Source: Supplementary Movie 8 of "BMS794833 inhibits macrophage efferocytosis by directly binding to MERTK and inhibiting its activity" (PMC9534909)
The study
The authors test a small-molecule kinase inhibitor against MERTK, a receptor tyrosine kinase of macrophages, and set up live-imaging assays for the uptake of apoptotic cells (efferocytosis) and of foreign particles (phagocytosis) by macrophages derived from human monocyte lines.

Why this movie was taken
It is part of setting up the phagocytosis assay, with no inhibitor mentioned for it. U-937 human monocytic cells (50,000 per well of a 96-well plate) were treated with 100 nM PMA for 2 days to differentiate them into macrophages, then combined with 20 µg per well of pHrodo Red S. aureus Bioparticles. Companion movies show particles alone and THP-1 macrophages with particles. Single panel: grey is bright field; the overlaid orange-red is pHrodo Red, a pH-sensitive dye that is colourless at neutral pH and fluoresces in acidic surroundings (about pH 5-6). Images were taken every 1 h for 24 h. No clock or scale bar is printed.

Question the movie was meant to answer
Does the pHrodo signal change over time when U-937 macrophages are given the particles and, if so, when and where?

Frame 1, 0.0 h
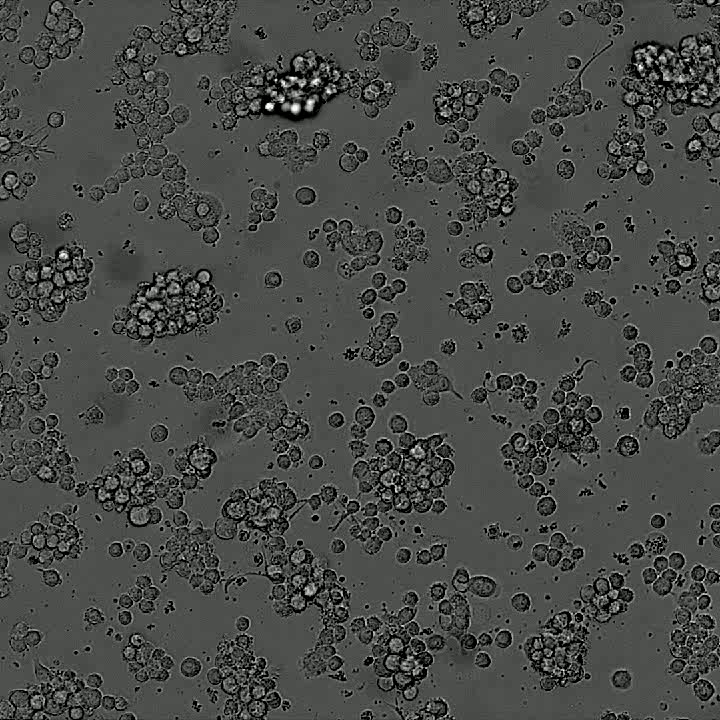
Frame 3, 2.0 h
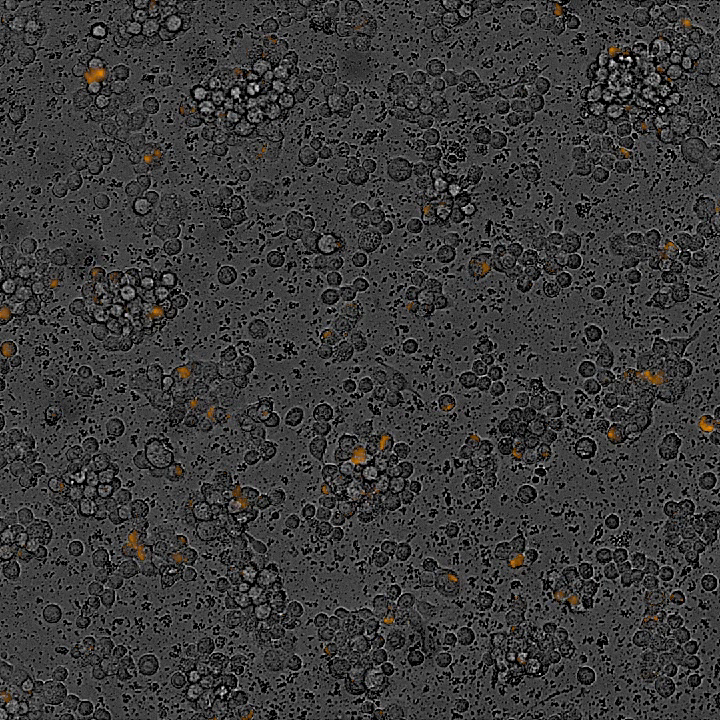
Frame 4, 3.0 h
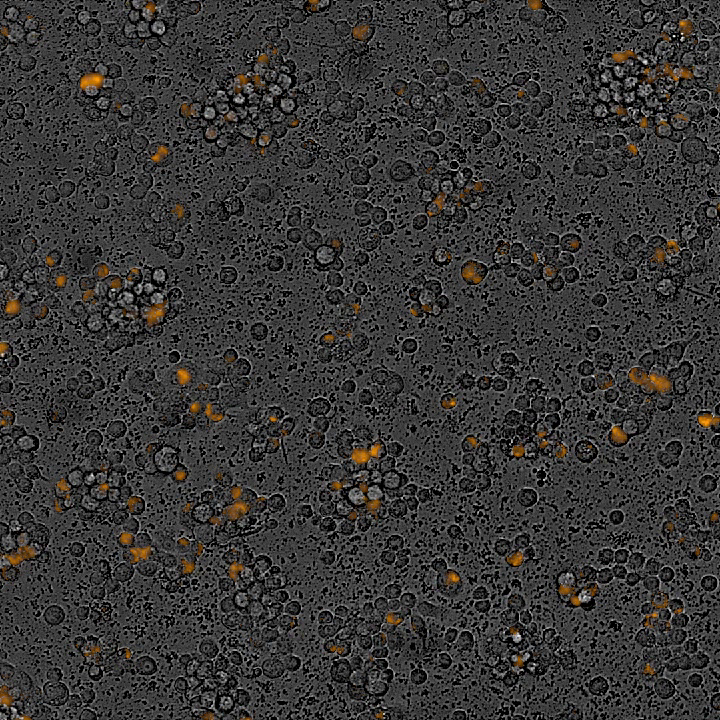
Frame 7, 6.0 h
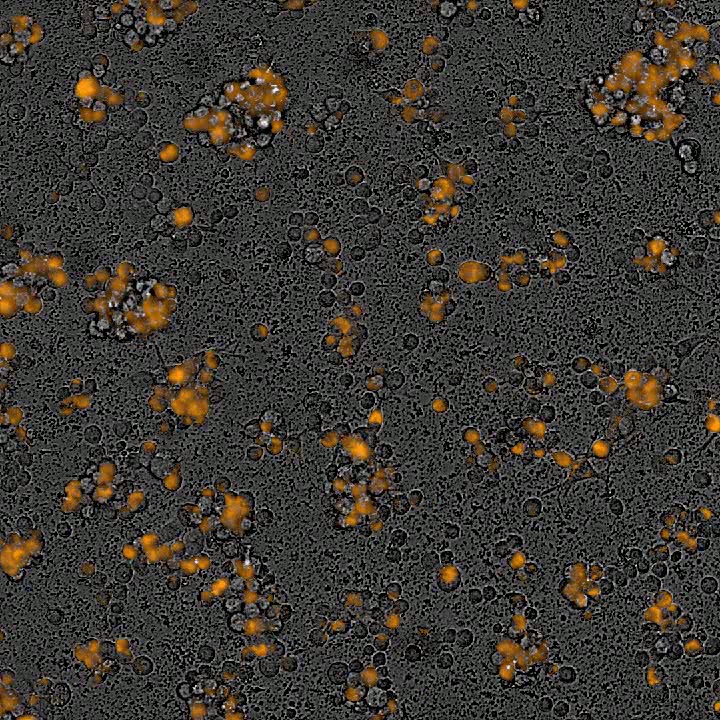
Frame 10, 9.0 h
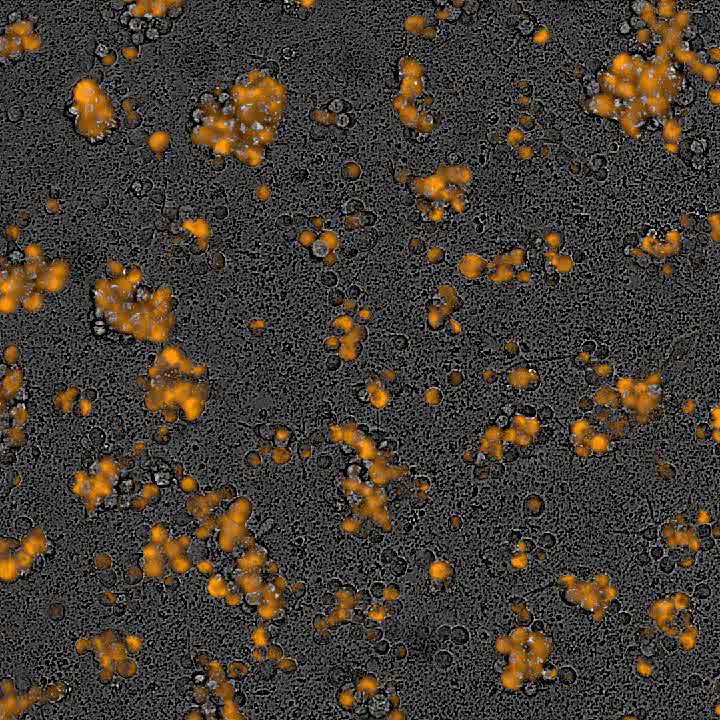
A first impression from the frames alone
Spread, sheet-like cells light up early, then lose their spread form and pull into compact loaded clusters. Seen: at 0-1 h both groups form wide, low-contrast, flattened sheets. At 2 h both already contain several pHrodo patches, while most cells of the thick round heaps are dark. From 3 to 6 h the upper sheet shrinks to a compact bright cluster with thin straight processes around it, and the lower one becomes a few bright rounded cells. The notes say spreading is not required for uptake. This sharpens that: spread cells may be the early eaters, and later roundness may follow loading, so shape at 6 h would be a poor guide to the starting state. Inference: bacterial ligands may trigger contraction and cell-cell adhesion, or the particle carpet may weaken attachment to the plastic. Easier access of thin cells to settled particles is a simpler reason for the early signal.

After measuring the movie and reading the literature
Flat macrophage patches tighten but eat no earlier
Two flat patches of human macrophage-like cells do draw together as they fill with labelled bacterial particles, but in this one field 14 flat patches did not start glowing detectably earlier than 12 thick heaps, so flatness does not reliably mark the early eaters.

Two tests this claim needs could not be run: spread area against onset cell by cell, because cells overlap and frames are an hour apart, and shrinkage without particles, because no macrophages-alone movie exists. The test that could be run, flat patches against heaps, did not support it.

PMA-treated U-937 cells sit in groups from flat, low-contrast patches to thick heaps. The first reader picked two flat patches, saw them light at 2 h and shrink by 6 h, and proposed that spread cells eat first and then round up. The raw description partly holds. Both patches are flat at 1 h and carry orange spots at 2 h. By hand outline the upper one shrinks 44% from 1 h to 6 h, partly because rim cells leave; the lower 20%; a third 28%. I did not outline heaps, so shrinkage is not shown to be special to flat patches.

The contrast with heaps is not detectable. At 2 h, 9 of 14 flat patches and 6 of 12 heaps carried signal; medians were 1.15 and 0.68% at 2 h, 5.7 and 5.4% at 3 h, 11.5 and 13.4% at 4 h. The tiny flat lead at 2 h is not significant, though a modest one cannot be excluded. Four flat patches were blank at 2 h. Some flat cells stayed flat and dark while neighbours filled.

One comparison leans towards the first reader. Lone round U-937 cells were slow (5 of 31 positive at 6 h), while 8 of 14 lone or edge spread cells were positive. Most of those 14 touch clusters, so being grouped and being spread are confounded, and the tracks are imperfect.

The THP-1 movie gives no help to the rule: flat or spindle cells were positive in 0 of 22 at 1 and 2 h and 1 of 22 at 3 h, isolated round cells in 3, 6 and 9 of 22. The round list was partly picked on brightness, so I claim only that flat cells do not lead there.

Particles alone never light. U-937 with viable Jurkat cells also gather into heaps without signal, but Jurkat cells may drive that. The cause of tightening is untested.

The paper shows this field in 6 h steps and plots intensity only. Clustering of PMA-treated U937 and THP-1 is already described (PMC9677084), and spreading has been tied to phagocytosis by gene manipulation (PMC8536695).

Conclusion: real tightening of selected patches; the early-eater reading is not supported.

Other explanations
Probabilities overlap and need not sum to 1.
1. Spread cells eat first and then round up because of loading (about 12%). For: upper patch; spread v lone round U-937, 8/14 v 5/31 at 6 h (confounded by grouping); small non-significant flat lead at 2 h. Against: 14 v 12 regions, p about 1 at 2-3 h; THP-1 flat/spindle cells not ahead. Order of loading and rounding in single cells is unresolved at 1 h.
2. Bacterial ligands or uptake trigger contraction or cell-cell adhesion whatever the starting shape (about 25%). For: timing at 3-6 h. Untested: no U-937-alone or inert-bead control. Weak against: U-937 with viable Jurkat cells gathers into heaps at 0.00% orange, but Jurkat cells may do this.
3. Particle carpet weakens attachment (about 10%). For: carpet grows dense at that time. Against: some cells stay flat, and one broad flat cell appears, on dense carpet.
4. Thin cells have better access to settled particles (about 10%). Against: predicts earlier sheets than heaps, not detected.
5. Visibility effect: flat cells vanish in carpet texture and under orange overlay (about 20% as a contribution). For: faint flat discs are still found on close view. Against: upper patch rim cells visibly move in.

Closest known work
Nearest opened: PMC9677084: PMA-differentiated THP-1 and U937 both organise in small adherent colony-like clusters; U937 more uniformly round, THP-1 more irregular. Same: clusters without cargo. Differs: fixed-time images, no link of shape to uptake time; also THP-1 more phagocytic with latex beads, opposite to the source paper's particles. It cites Zhao et al. 2019 on aggregation of PMA-treated U937 on gelatin (title seen only).
PMC8536695 (opened): TBC1D10C overexpression raises macrophage spreading and B. cenocepacia phagocytosis together; gene manipulation, not natural shape or timing.
PMC5012892 (opened): real-time pHrodo bioparticle assay; no shape-versus-onset result in the passages read.
PMC7990916 (opened): U937/THP-1 bead uptake boosts LPS response; no shape result in the passages read.
PMC10970235 (abstract only): mCRP causes FAK-dependent U937 aggregation.
PMC12486203 (abstract only): confinement raises phagocytic fraction in microglia-like cells.
Left as new: only hourly pictures of 3 patches tightening while they load, without a cause.

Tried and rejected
Mean bright-field brightness does not separate classes (flat 60-66, heap 58-64); pixel SD nearly does (27-37 v 38-48), so the hand classes have some independent support. The 14 lone/edge spread U-937 cells (8/14 positive at 6 h) go against my reading but are not a clean spread-versus-round test because most touch clusters. Fixed masks on 34 lone round cells gave 0.28% at frame 3 and 3.7% at frame 7; the disc was about twice cell area, so this understates them. Template tracks of lone cells drift in dense carpet in a substantial part of cases. THP-1: round 3/22 above 5% at 1 h, 6/22 at 2 h, 9/22 at 3 h, 11/22 at 6 h; flat/spindle 0, 0, 1, 4 of 22. My round list began with four cells already orange, so its p values (0.004 and 0.001 at 2-3 h) are biased; without them the round counts are at least 0, 2, 5, 7 of 18. That shows no flat lead; it does not prove a round lead. THP-1 tracks after frame 2 were not checked by eye. Jurkat movies were not quantified for area, as Jurkat cells cannot be told from macrophages.

